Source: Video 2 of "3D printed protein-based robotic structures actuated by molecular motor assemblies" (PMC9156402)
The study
A cell-free system. The authors 3D print microscopic structures from a bovine serum albumin hydrogel containing biotin, coat them with biotinylated actin filaments through neutravidin, which also crosslinks the filaments, and add preassembled rabbit skeletal muscle myosin II filaments with ATP. They ask how the coat and the printed structure behave together.

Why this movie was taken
It looks at a hinge module, the free-standing V unit: two stiff arms (pillars) joined by a thinner, softer joint, with a stabilizing apex meant to prevent overstretching. Two similar objects are seen, one above the other, in a single panel. Myosin filaments are added with 0.5 mM ATP, and imaging starts immediately afterwards. Blue is most likely actin labelled with Alexa Fluor 647 phalloidin, as in the paper's matching still figure, which is a side view; the video caption does not state the colour or the view. The printed clock runs from 0 to 27 min over 10 frames (about 3 min apart if evenly spaced). Scale bar 10 µm.

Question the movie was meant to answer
Does the shape of the V units change over time after myosin and ATP are added, and if so, how and how fast?

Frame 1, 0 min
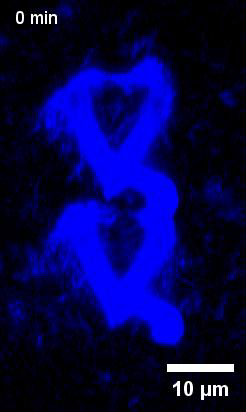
This is a minimal synthetic "muscle on a skeleton". The printed albumin gel is the elastic skeleton, and biotin-neutravidin links tie actin filaments to it and to one another. Bipolar myosin II filaments, fuelled by ATP, should walk toward actin barbed ends and slide filaments past each other. Crosslinks can turn that sliding into net contraction, and anchorage passes the tension to the gel. The thin joint should yield before the stiff arms, so the experiment asks whether the actin skin can bend the hinge against its elasticity, or whether it instead slips, tears or peels away.

At the start both V units stand open. Their arms diverge from a joint, leaving a mostly actin-poor gap roughly 7-8 µm wide near the arm tips. Actin, the probable label, coats the arms and joints thickly, though signal saturation hides the coat's density and the gel's exact outline. Actin also spans the arm tips of one unit and joins the two units, so they may pull on each other. Looser wisps fringe the arms, probably filaments reaching into solution. The rounded lobe beside each joint is probably the unit's anchor: in the paper's companion zigzag movie, only the end V carries such a lobe, and it stays in place while the rest of the chain swings. The pointed end beyond the joint is then the better candidate for the stabilizing apex. Myosin is unlabelled, and a single frame cannot show whether tension has already begun to build.

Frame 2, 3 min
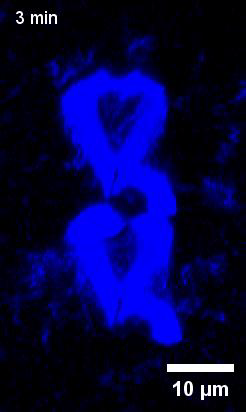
Within three minutes, myosin has probably begun contracting the actin coat and drawing the arms together. The gap near the arm tips narrows from about 8 to 6.5 µm in the upper unit and from about 7 to 4.5 µm in the lower one, while the point of each V stays put. In the upper unit, the inner and outer edges of the right arm both move inward by nearly 1 µm, which fits bending at the soft joint better than a coat that merely thickens.

The coat itself also compacts. The ragged fringe on the outer arms pulls in to a smoother edge, and the actin spanning the upper arm tips thickens, so crosslinked filaments are probably being reeled in. Some wisps remain detached outside. Because actin marks the coat rather than the gel, compaction may exaggerate the closure, especially where actin bulges into the lower gap. Thin actin-poor slits now cross both joints, perhaps creases or small tears in the coat.

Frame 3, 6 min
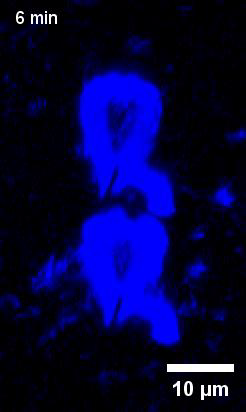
Both hinges keep closing, and the motion now looks more like true bending than coat compaction alone. In the upper unit the outer width across the arms drops from about 16 to 12 µm and the gap from about 6.5 to 4.3 µm. In the lower unit they drop from about 16 to 13 µm and 4.5 to 2.7 µm. The left arms swing most, their outer edges turning by roughly 10-20°, while the outer edges of the right arms, next to the comparatively steady lobes, move less than 1 µm. The inner edge of the upper right arm advances more than its outer edge, by about 1-1.6 µm, so actin is also thickening into the gap and the gap alone overstates the bending.

As the upper left arm's tip swings inward, its foot shifts outward by almost 1 µm and the slit beside it widens, as if the arm pivots like a lever. The slits are therefore more likely joint openings than the coat tears I suggested. The two halves of the pointed apex probably abut when the V is open, which would stop it overstretching, and part as it folds; folded joints in the companion zigzag movie also end in split points.

Actin now bridges the lower arm tips, while its links between the two units largely part, so each hinge probably closes under its own coat. Loose actin gathers into denser clumps, consistent with active myosin, though some outer-edge narrowing may still be coat compaction.

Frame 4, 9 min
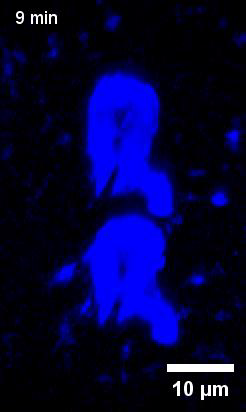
Both hinges keep folding, but bending is already slowing. The gap between the arms shrinks to about 2 µm in the upper unit and from about 2.7 to 1 µm in the lower, which is nearly shut. Outer widths fall to about 10.5 µm (upper) and 11.5 µm (lower), again mostly because the left arms swing in. The upper unit narrows by about 1.3 µm across the middle of its arms, against roughly 3 µm in the previous interval, so the coat meets rising resistance or generates less pull. The outer edges of the arms beside the lobes move only about 0.2-0.6 µm, as expected if the lobe anchors and braces that side.

The lower unit now shows the lever motion too: its left foot kicks out by about 0.7 µm and its slit gapes as the arm closes. This strengthens the case for pivoting at the joint, although compacting coat may still fill part of the gap.

Actin over the lower tips changes from two humps to one smooth dome, as expected if crosslinked filaments there are under tension. The units are now clearly separated, yet both keep closing, so neither needs a pull from the other. A loose wisp beside the lower left arm condenses into a compact clump, probably through local myosin contraction.

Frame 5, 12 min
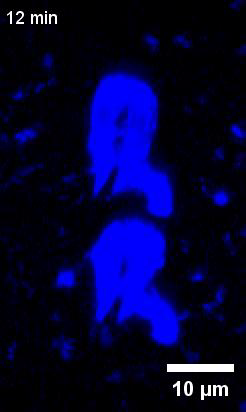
Closure slows further but has not quite stopped, so actomyosin tension is probably approaching balance with the bent joints and the material packed between the arms. Across the middle of the arms the upper unit narrows by about 0.7 µm to roughly 10 µm, and the lower by about 0.5 µm to roughly 11 µm. The remaining slivers of actin-poor gap persist without clearly closing. The arms, or their thickened coats, may be pressing together. Falling ATP or a fully compacted coat could also explain the slowdown, and this movie cannot separate them.

The coat is still remodelling. The actin dome over the lower arm tips sinks by about 0.6 µm, and a bump on the outside of the right arm smooths away, deepening the notch above the lobe. Both left feet edge outward by 0.3-0.5 µm and both slits open further, a smaller continuation of the lever motion. Beside the lower left arm, a loose clump is now rounder, which fits continued local contraction, though it may simply have turned.

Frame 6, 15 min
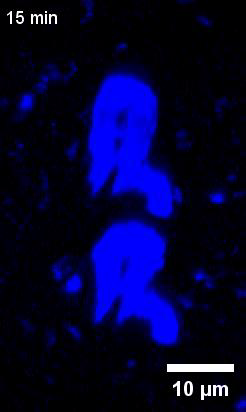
Both hinges now almost hold closed, so the system is settling into a bent state rather than springing back. The units narrow by only about 0.3 µm, and the actin-poor slivers between the arms persist, as do both lobes. Holding shut does not show that myosin is still cycling: continued ATP-driven tension could do it, but so could rigor crosslinks after ATP runs out, the neutravidin-crosslinked coat, or jammed arms.

Only small adjustments remain at the coat's edges. A tuft on the lower left shoulder pulls in by roughly 0.7 µm, the dome above it sinks by about 0.3 µm, and the tips of both left feet extend outward by about 0.2 µm. This fits late compaction with perhaps a last trace of lever motion.

Most loose actin clumps have changed position, so they are probably drifting freely. That weakens my earlier reading of their changing shapes as local contraction, since turning or exchange between frames could look the same. Two clumps on the lobe side keep their places, so some actin may be stuck or tethered.

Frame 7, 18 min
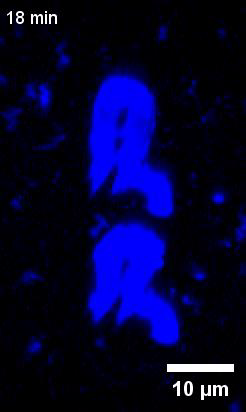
Both hinges stay folded. The units narrow by at most about 0.3 µm and the actin-poor slivers between the arms persist in both, so the bent state holds without springing back and with little further closure. Any elastic recoil of the joints is still being held, whether by cycling myosin, by rigor binding, by crosslinks or by jammed arms.

The clearest change is local. The lower left arm gains a rounded actin bump about 3 µm long, standing out by roughly 1 µm just above its foot. The foot's point and the neighbouring slit barely move, so this is not more lever motion. A loose clump that lay beside this arm is no longer there, so it may have docked, held by neutravidin or by myosin filaments bridging it to the coat. Its path was not captured, however, and a bulge in the coat or another clump passing by could look the same. Most other loose clumps have again changed position, consistent with drift.

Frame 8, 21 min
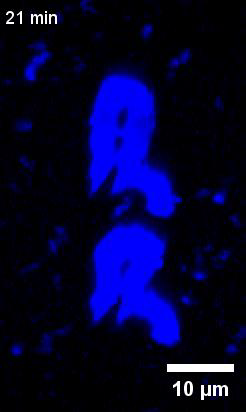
The folded hinges hold their shape again. The upper unit stays a little over 9 µm across the middle of its arms, the actin-poor slivers persist in both, and the feet and lobes barely move. Neither recoil nor clear further closure is visible. Stable posture alone still cannot separate sustained myosin tension from rigor binding, crosslinks or jammed arms.

The bump on the lower left arm remains, flatter by only about 0.3 µm. Actin there has therefore stayed attached for at least one interval, which fits docking or a lasting coat bulge better than a clump passing by. A small actin speck now touches the upper lobe's outer edge, and a wisp sits below the upper joint. Either could be about to attach or only passing.

Three clumps beside the lobe side of the units now keep nearly the same positions, so they are probably stuck to a surface or tethered, while most others have moved or been replaced.

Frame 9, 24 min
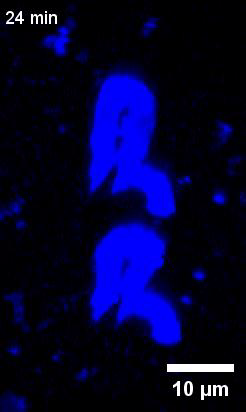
Both hinges stay folded. The upper unit is still a little over 9 µm across the middle of its arms, and the feet, joints and lobes keep their positions, so the bent posture shows neither elastic recoil nor renewed closure.

The only hint of change is in the coat. The upper of the two actin-poor slivers in the upper unit becomes thinner and more curved, while the arms' outer edges hardly move. If real, this is probably actin shifting or settling into the gap rather than the arms swinging, but it is close to the limit of what these saturated, compressed frames can resolve.

The actin speck at the upper lobe and the wisp below the upper joint are both gone, so neither attached lastingly. The bump on the lower left arm persists, a little flatter, which further supports firm attachment or a coat bulge. The three clumps on the lobe side again stay in place while others move or are replaced, strengthening the case that they are stuck or tethered.

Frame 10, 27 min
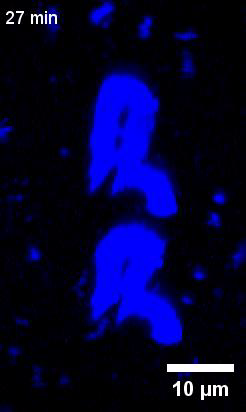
Both hinges end the movie folded, with no recoil at any time after closure. The upper unit is still a little over 9 µm across the middle of its arms, and the feet and joints stay in place. Across the whole record, the V units do most of their closing within about nine minutes of imaging, slow progressively, creep inward slightly until about 18 min, and then hold. That fits actomyosin tension bending the soft joints until something balances or blocks it. This movie alone, without a myosin-free or ATP-free comparison or a release of tension, cannot show what keeps them shut. In the paper's companion V-unit movie, raising ATP from 0.5 to 4 mM partly reopens the arms, so ATP-sensitive myosin attachment probably carries part of the load here too, rather than permanent crosslinks or jamming alone.

The upper actin-poor sliver is again wider and straighter, so the actin settling I suggested at 24 min was probably only flicker.

Loose actin still reaches the coat: a small bump appears on the upper right arm, and wisps lie in the notch above the lower lobe and below the lower left foot. Whether they attach is unknown. The three lobe-side clumps remain in place, further supporting tethering.

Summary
Myosin II filaments, fuelled by ATP, probably slide crosslinked actin filaments in a coat anchored to an elastic albumin skeleton, so contraction of the coat loads the soft joint. At 0 min both V units stand open, with gaps of about 7-8 µm near the arm tips and actin linking the two units. By 3 min the coat's fringe has compacted and the arms are approaching. By 6 min the actin links between the units have largely parted, yet both units keep folding, so neither needs the other's pull. By 9 min the gaps are down to about 2 µm (upper) and 1 µm (lower). The arms away from the lobes swing most, while their feet kick outward and slits open at the joints, as expected of levers pivoting beside an anchor. Closure slows from 9 min, with small further narrowing to about 18 min. The hinges then stay folded to 27 min, with only small coat changes and loose actin moving nearby.

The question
Yes, both V units change shape: the arms fold together mostly within about nine minutes, with tip gaps shrinking at roughly 0.6-0.7 µm/min on average, and then stay closed to 27 min. The 0, 3, 6 and 9 min frames show folding, 12-18 min the slowdown, and 18-27 min the hold. The movie answers whether and how fast clearly, within its 3 min sampling, but how only partly. Opposite movements of arm tips and feet support bending at the joint, but actin marks the coat and thickens into the gap, so compaction exaggerates closure. No myosin-free or ATP-free comparison is shown here, so the motor cause is inferred. In the paper's companion V-unit movie, raising ATP from 0.5 to 4 mM partly reopens similar units, and returning to 0.5 mM closes many again, which points to ATP-sensitive myosin attachment rather than permanent crosslinks or jamming alone.

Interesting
1. Closure tapers rather than stopping abruptly. Across the middle of the upper unit's arms the width falls by about 3, 1.3, 0.7 and 0.3 µm in successive intervals from 3 to 15 min. This fits tension approaching balance with a stiffening hinge, but progressive contact between the arms, a compacted coat or falling ATP would also slow it. The taper is fairly clear, its cause is not. Faster imaging, a labelled gel and wider-angled Vs would test it; severing actin or changing ATP late would show what maintains the fold.

2. Both units fold asymmetrically. From 3 to 15 min the outer edge of the arm away from the lobe turns by about 25°, and that of the lobe-side arm by only about 3-7°. The lobe is probably the anchor: in the companion zigzag movie the one V with such a lobe stays put while the rest of the chain swings. The slits are probably the two halves of the stabilizing apex parting as the joint folds. The asymmetry is clear, the anchor role probable and the apex reading a guess. Mirrored lobes should reverse the asymmetry, and anchoring at the joint itself should abolish it.

3. Diffuse actin around the units gives way to compact clumps, and a lasting bump appears on the lower left arm at 18 min after a nearby clump disappears. Myosin may gather loose filaments, and the coat may capture them. Clumping is fairly clear, capture uncertain. Fast tracking of separately labelled actin, with blocked biotin sites or inhibited myosin, would test both.

